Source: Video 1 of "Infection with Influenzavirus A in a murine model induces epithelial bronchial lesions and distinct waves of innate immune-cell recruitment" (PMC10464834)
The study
The authors infect C57BL/6 mice intranasally with influenza A virus (A/Puerto Rico/8/34 H1N1) and study lung damage and innate immune cells with flow cytometry, cytokine assays and two-photon microscopy.

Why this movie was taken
It belongs to the ex vivo live lung slice imaging. Slices were cut without agarose filling and kept at 37°C. The mice express YFP under the CD11c promoter (yellow: CD11c+ cells such as lung macrophages and dendritic cells); the virus carries RFP fused to its NS1 protein (red: viral signal). Blue can be collagen second harmonic or F4/80-BV421 macrophage staining; which applies here is not stated. The small pale orange-white spots are not identified. Single panel, 30 frames; day after infection, frame interval and scale are not given for this file.

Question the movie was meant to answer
What do CD11c+ cells do over time in a lung slice exposed to the virus, in position, shape and contact with other cells or with red signal?

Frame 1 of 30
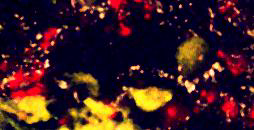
This is a living slice of mouse lung, where thin-walled alveoli are patrolled by CD11c+ phagocytes. In the lung, CD11c marks alveolar macrophages, which crawl over the airspace surface clearing particles and dying cells, and dendritic cells, which sample antigen from within and beneath the epithelium. YFP alone cannot separate the two. Influenza replicates mainly in epithelial cells. NS1 is made inside infected cells and blunts their interferon response, so NS1-RFP reports viral protein production. A phagocyte could carry it after engulfing infected debris or, since an NS1 reporter virus also lit a minority of lung dendritic cells and macrophages, after its own infection [PMC4376807].

The movie asks whether CD11c+ cells move, reshape or engage virus-positive cells. At the start, NS1-RFP is patchy, as expected of focal infection. CD11c+ cells already lie close to it: one broad cell abuts a large virus-positive patch, and a cluster has RFP signal at its edge. Overlap in a single optical view proves neither uptake nor infection. The central cell is plump and tapers to a point. A thin beaded strand runs from there toward the cluster, but its mixed signal resembles the granules more than YFP, so it is probably not a protrusion of the cell. A rounder cell and a curved one have weaker YFP, through lower expression or greater depth. The dark region between them is probably airspace. The unidentified granules partly line its margin and might be autofluorescent septal material or debris. Motility cannot be judged yet.

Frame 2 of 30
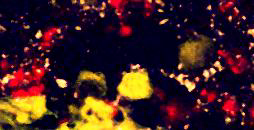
The central CD11c+ cell is crawling. Its body has advanced toward the curved cell and up to the granules at the airspace margin, while its far end has pulled in, turning a long tapered shape into a compact block. Most virus-positive patches and larger granules stay put, so this is the cell's own movement rather than slice drift. It went toward its tapered end, so that point was probably a leading protrusion, with actin pushing the front and myosin contraction drawing in the rear.

The cell now touches granules, but they remain outside its bright body, so uptake is not shown. Faint NS1-RFP appears beside the vacated space, perhaps simply uncovered. The beaded strand keeps its place as the cell shifts over its upper end, so it may be a tissue fibre or an attachment.

Neighbours reshape more than they travel: the curved cell arches around a dark centre, and a clustered cell broadens around a dark hole, possibly a vacuole or a gap between processes.

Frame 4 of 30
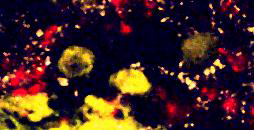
The curved CD11c+ cell has now left its place, so my view that the neighbours mostly reshape no longer holds for it. It first rose away from the cluster while a thin YFP+ process linked it to the central cell. By this frame the link is gone and the cell has moved roughly a body width in total, toward the virus-positive margin, without touching the NS1-RFP patches. The link was probably a brief exploratory protrusion or a stretched membrane tether that retracted, broke or left the optical plane; nothing shows material passing through it.

The travelling cell has closed from an arch into a ring. Its dark centre moved with it, which favours an internal YFP-poor compartment, such as a large vacuole, or a cup-shaped body over a gap in the tissue.

The central cell barely advances, instead flattening and pushing a faint blunt lobe toward the vacated space, probably an actin-driven lamellipodium. It has not engulfed the granules beside it.

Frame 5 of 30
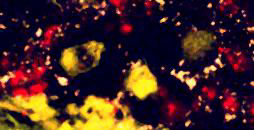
The central CD11c+ cell has reversed. It has withdrawn the faint lobe facing its ring-shaped neighbour, and its body has shifted back toward the ground it left earlier, while the larger virus-positive patches hold still. That lobe was therefore probably a short-lived probe, with actin growth and contraction now reorganised along another axis. The cell's edge again meets the faint NS1-RFP patch, which supports my guess that its earlier retreat uncovered this signal. Contact alone does not show uptake. Its newly tapered end overlaps granules at the airspace margin, but these have kept their place while the cell moved, so they are neither carried nor visibly taken up.

The ring-shaped cell is also repolarising, stretching a broad lobe into the dark space, away from the nearest large virus-positive patches, while its rear stays near its old place. Its dark centre has enlarged and shifted, and now contains a small granule. This could be a particle in a phagosome or cupped by the cell, or one at another depth.

Both cells look exploratory, with no sustained approach to virus signal. The dim rounded cell stays put.

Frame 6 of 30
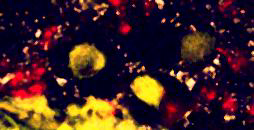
The central CD11c+ cell carries on with its reversal, now as directed crawling. It pulls its tapered end clear of the granules and becomes a smooth oval pointing toward the virus-positive patches on its far side. The granules stay behind in place as a loose cluster, so the cell has not cleared them. Its leading flank now overlaps the faint NS1-RFP patch and its tip lies close to a brighter one. This is its closest approach to virus signal so far, but a single step cannot separate attraction from wandering, and overlap in this view is not uptake.

The ring-shaped cell draws in its rear while its front edge holds, rounding up a little further from the large virus-positive patches. YFP now spans much of its former dark centre, leaving a dim pocket near one edge, and the enclosed granule is no longer distinct. Such quick remodelling fits a cup closing or tilting better than a fixed vacuole, though a focus shift could contribute. The dim rounded cell remains in place.

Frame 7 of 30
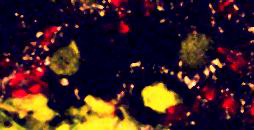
The central CD11c+ cell has now reached the brighter NS1-RFP patch it was pointing at. It comes to rest with its edge notched around the signal, while the patch holds its position. The cell has also broadened and extends a thin, YFP-dim lobe just past the patch, probably an actin-rich lamellipodium feeling along the infected tissue. This continued approach makes attraction more plausible but does not rule out chance. The RFP remains at the cell's border, so contact is shown but uptake is not.

The former ring-shaped cell has reversed, crossing over half a body width back toward the large virus-positive patches, still short of touching them. A bright point on its trailing side is probably a retracting tail. Its body is dimmer and its dark pocket has shrunk to a dot, again favouring a changing cup or fold over a fixed vacuole, though tilt or depth could contribute.

Many granules look rearranged around the stationary virus patches, but they now resemble their pattern in frames 1 and 4. That recurrence fits fixed tissue material seen at slightly shifting focus better than loose, drifting debris.

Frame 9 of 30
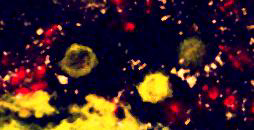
The central CD11c+ cell has let go of the virus-positive patch. It first stretched into a wedge, with one corner overlapping the NS1-RFP and another reaching toward the granules, then pulled the virus-side corner free and rounded up away from it. Probably a new front formed on the far side while contraction and loss of adhesion freed the old contact. The NS1-RFP patch stays behind as a compact spot, shifting only slightly, much as neighbouring patches do. The contact was therefore brief, without wholesale engulfment, though small-scale sampling cannot be excluded. This weakens the case for attraction that I made earlier.

The other mobile cell again turns away from the large virus-positive patches. It pushed out two YFP-bright lobes flanking a cleft, then became a ring with a wide YFP-poor centre. Arms curling around and joining would explain this, as in a large ruffle or cup, favouring a changing fold over a permanent vacuole. No target is visible inside, so fluid uptake or simple exploration remains a guess.

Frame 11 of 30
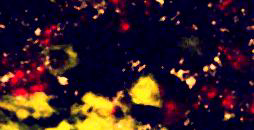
The central CD11c+ cell briefly re-contacts the virus-positive patch and lets go again. It splits its near edge into two short lobes, one touching the NS1-RFP, then draws back toward the CD11c+ cluster as a flat-based wedge with one corner still pointing at the patch. Repeated brief probing fits this better than committed engulfment, since the patch remains outside the cell.

The ring-shaped cell reverses yet again, moving about half a body width to the virus-side margin and overlapping granules there. Its YFP thins on that side and stays brighter at the rear, so it may be spreading a thin front around a still-empty centre.

The dim rounded cell, so far stationary, fades almost completely while its neighbours stay bright. It probably moved out of the optical plane; death is not shown.

Many granules again take up an earlier arrangement, as expected of tissue-attached material seen through small focus shifts.

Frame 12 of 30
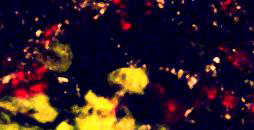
The central CD11c+ cell has now pulled fully away from the virus-positive patch and is crawling back across the dark space toward its mobile neighbour. The corner that pointed at the NS1-RFP is withdrawn, and a broad lobe extends on the opposite side, so the cell has probably set up a new actin-rich front while contraction draws in the old one. The patch stays where it was and fainter NS1-RFP beside it is left clear, again arguing against bulk removal. Small YFP-poor pockets in the new lobe could be vacuoles or folds; none visibly holds viral signal. The cell's underside meets the strand from the cluster, which has kept its place, so a tissue fibre or attachment remains likelier than a protrusion.

The ring-shaped cell has become a crescent, its YFP-poor hollow narrowed and facing the virus side. That fits the changing cup proposed earlier. The dim rounded cell is no longer visible, its fate still unknown.

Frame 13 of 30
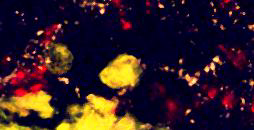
The central CD11c+ cell keeps crawling away from the virus-positive tissue, and the body has now followed the lobe it put out. It has gathered into a broad, blunt-fronted oval, angled toward its mobile neighbour and the open space, with its dimmer YFP now at the rear. This is probably a thin trailing edge that contraction is drawing in. The small YFP-poor pockets in the lobe are no longer distinct, so folds that filled in seem likelier than lasting vacuoles. The NS1-RFP patches it visited hold their places, and the gap to them widens.

The strand to the cluster now shows only as a short isolated piece. Its beads carry the granules' signal, and granules across the field also change their pattern in this step, so a small focus shift explains the gap better than an attachment parting as the cell moved off.

The crescent-shaped neighbour rounds up almost in place, withdrawing its thin virus-side edge while mottled, weak YFP spans its hollow, consistent with a closing or tilting cup.

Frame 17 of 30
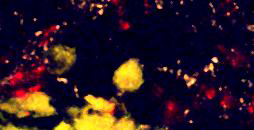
The central CD11c+ cell has stalled and rounded up. It draws in the front it was pushing toward its neighbour while its opposite edge roughly holds, so it leaves a smaller, more compact outline. Contraction with little new actin-driven protrusion would explain this, with volume probably shifting into depth. Midway, two short spikes stood out where the cell overlaps the granules at the airspace margin. One has the granules' signal and lies where a granule sat before; the other contains some YFP, so at most one was a brief protrusion. A YFP-poor pocket in the retracting front also came and went, favouring a fold or short-lived vacuole.

The beaded strand spanned the gap to the cluster again before only a stub showed. Static granules elsewhere revisit a similar arrangement about every four frames, so fixed material passing in and out of focus fits better than breaking and rejoining.

The neighbour stays in place, reopening its hollow toward the virus side and filling it again, like a flexing cup. In the cluster, a dark hole persists, one cell keeps a blunt finger toward the open space, and NS1-RFP remains at the margin, without demonstrated uptake. RFP, YFP and granules have all been dimming across the field, so fainter NS1-RFP does not show viral clearance.

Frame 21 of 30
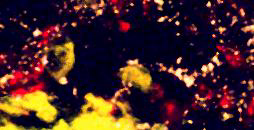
The central CD11c+ cell has ended its stall and turned back toward the virus-positive tissue. It first reshapes nearly in place, trying several blunt corners, then mostly in the last step shifts about a third of a body width and lengthens obliquely, its tip meeting the faint NS1-RFP patch. A new front has probably won out over competing probes, but this return still fits local wandering. Its YFP dims while almost everything else brightens, so it is probably thinning or slipping out of the optical plane. The field faded steadily until frame 20 and then jumped back to about its starting brightness in one step, as after an imaging adjustment, so the stronger RFP does not show new NS1 production.

The beaded strand reconnects, detaches and reconnects, its base fixed at the cluster's RFP-positive edge. Because its beads share the granules' signal, anchored tissue material passing through focus remains the likeliest explanation.

The neighbour's hollow opens until only a thin arc shows, partly because the field was then at its dimmest, and a tall crescent reforms, tapering to a granule, as if its cup were spreading and tilting. Neither cell visibly takes up virus signal.

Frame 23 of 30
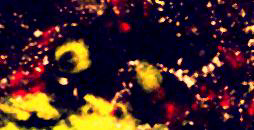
The central CD11c+ cell has pulled off the faint NS1-RFP patch and then returned to it. It first shrank to a small, dim body against the granules, baring the patch as a weak ring, then lengthened obliquely until its tip met the same signal again. Its body now lies farther toward the virus side, with some granules left behind. Loss of adhesion followed by a new actin-driven front would explain this, though some of the shrinkage was probably movement in depth. The patch persists, again favouring repeated probing over engulfment.

The neighbour releases the virus-side margin slowly, then travels faster into the open space, about half a body width in all. Its tapered tail leaves the granule uncollected, and its arms curl into a bright, compact crescent around a still-empty hollow, consistent with a travelling cup.

The beaded strand keeps its place as the central cell departs, as expected of anchored tissue material.

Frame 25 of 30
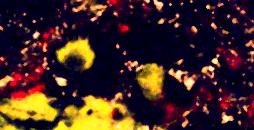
The central CD11c+ cell is pressing further into the virus-positive tissue. It first broadens into a rounded body, then narrows and lengthens until its leading end covers most of the faint NS1-RFP patch, leaving only a rim visible. Spreading followed by contraction of the sides and rear would explain this. The cell could be lying over or under the signal, so uptake is still not shown. A YFP-poor pocket opens at its rear, probably a fold or vacuole, and the granules there are left behind.

The neighbour stays roughly in place but reorients its cup. A lobe partly fills the hollow, which then reopens toward the cluster, while short spikes appear on the opposite edge, probably small actin protrusions.

In the cluster, a rounded CD11c+ body reappears in the gap where one was visible in frames 5 and 6, so it is probably rising back into focus, though a newly arrived cell cannot be excluded. The blunt finger shortens. The strand's outer end shows as separate beads with only its base constant, again as if it were granular material crossing the focal plane.

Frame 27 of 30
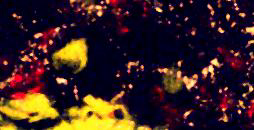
The central CD11c+ cell has left the faint NS1-RFP patch it was covering. It first rounds up and draws its tip back, exposing part of the signal. Then, in one fast step, it appears about a body width away, among the granules on the far side, as a smaller, much dimmer body. Its CD11c+ neighbours keep their brightness, so it is probably slipping between tissue layers and out of the optical plane; death is not shown. With no visible link between the two positions, a different cell rising there cannot be excluded. The faint patch remains, so the covering I described was probably overlap or brief contact, not bulk uptake.

Two compact NS1-RFP patches, the one touched at frame 7 and another across the open space, each lose roughly half their signal over this interval, most of it in the same fast step. Fading together so far apart fits a slight focus shift better than separate infected cells being cleared, though loss of cells cannot be ruled out.

The neighbour opens into a wide arch, pushing a lobe into the open space, then compacts and fills most of its hollow, again like a flexing cup. A tiny RFP speck at its inner edge is fleeting and does not establish uptake.

In the cluster, the rounded body brightens and then dims but is still visible, and the strand's outer end has reformed, which fits material moving through focus.

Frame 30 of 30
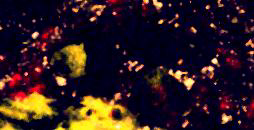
The central CD11c+ cell is probably still alive and probing, then slips out of view again, if this dim body is the same cell. Among the granules it first splits into two arms joined at a base. It then gathers into a compact, brighter body about half a body width nearer its neighbour before fading to a mottled remnant beside the faint NS1-RFP patch. Because its YFP recovered before fading, movement through depth is likelier than death.

The granules and the faint patch remain, but the two compact NS1-RFP patches that were fading are now almost gone, whereas broader virus-positive areas keep most of their signal. No CD11c+ cell lies over either compact patch as it disappears, so engulfment by a visible cell is not supported; a focus shift, perhaps with bleaching, or loss of the infected cells remains possible.

The neighbour stays put while its hollow reopens toward the virus side. A curled arm thins to a faint trace around the empty space, and the body dims to a crescent, so the cup is probably thinning or tilting out of plane. Clustered cells remodel their edges, one extending a short spike into the gap, while their dark holes persist.

Overall, the two mobile cells wander locally and change shape repeatedly. The central cell touches viral signal several times, but neither shows lasting attachment or clear uptake.

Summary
CD11c+ phagocytes in this infected lung slice patrol beside virus-positive tissue by extending a front, contracting the rear and often reversing. Frame interval is unknown, so times are frame numbers. Two YFP+ cells move locally while a clustered group mostly remodels its edges. The central cell advances (frames 1–2), reverses (5–6), meets a compact NS1-RFP patch (7) and releases it (9). After brief re-contact at 10, it crawls away (12–13), stalls (17) and returns to a fainter patch (21–25, leaving it briefly at 22). At 27 a dim body appears elsewhere, perhaps the same cell, and little YFP remains at 30. Its neighbour changes from an arch (1) to a ring (4) and a filled oval (6), then repeatedly opens and closes a YFP-poor hollow, like a flexing cup. A dim rounded cell fades by 11–12 and does not return. Movement through depth probably explains the fading; death is not shown.

Two imaging effects limit the reading. The whole field dims to frame 20 and jumps back at 21, so RFP brightness cannot be read as NS1 production or clearance across that step. Static granules revisit similar arrangements about every four to five frames, which points to cycling focus. The beaded strand beside the cluster shares their signal, so it is probably anchored tissue material, not a cell process.

By frame 30, the patch touched at frame 7 and another compact patch across the open space are no longer distinct, so viral signal did not persist everywhere.

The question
The movie answers this partly. It clearly shows CD11c+ cells changing position and shape: the central cell in frames 1, 6, 12 and 21, and its neighbour in 1, 6, 12, 21 and 30. The cells wander and reverse, with only a transient YFP+ link between the two (frame 3). The central cell's edge meets the compact NS1-RFP patch at 7–8 and 10, and meets or overlaps the fainter one in 5–11, 21 and 23–26. It leaves both behind, and uptake is not shown. Attraction to virus cannot be judged without tracks from many cells and an uninfected control. Macrophages and dendritic cells cannot be separated, and speed cannot be calculated.

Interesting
1. The neighbour's hollow repeatedly opens and fills (frames 4–30). This could be a large ruffle or cup sampling fluid, or a body folded over a space. Its opening does not follow the granules' focus cycle, so focus alone is an unlikely cause. I am confident of the reshaping, not its function. Fluorescent dextran, membrane and actin labels in fast 3D imaging would test it, with macropinocytosis inhibitors.

2. Two compact NS1-RFP patches fade together, mainly between frames 25 and 30, while broader virus-positive areas lose much less. Infected cells may have lysed or been cleared, but the shared timing of two distant patches favours focus drift, perhaps with bleaching. No visible CD11c+ cell covers them as they vanish. Confidence in a biological cause is low. Z-stacks, a stable reference label, a death dye and depletion of CD11c+ cells would help.

3. In the cluster, NS1-RFP lies along the edge of a dark hole from frame 1 to frame 30. Such persistence could mean infected material pressed between cells, material held at a phagosome, or mere overlap; no step of engulfment is seen. Confidence is low. High-resolution 3D imaging with membrane and LAMP1 labels would distinguish a phagosome from a gap.

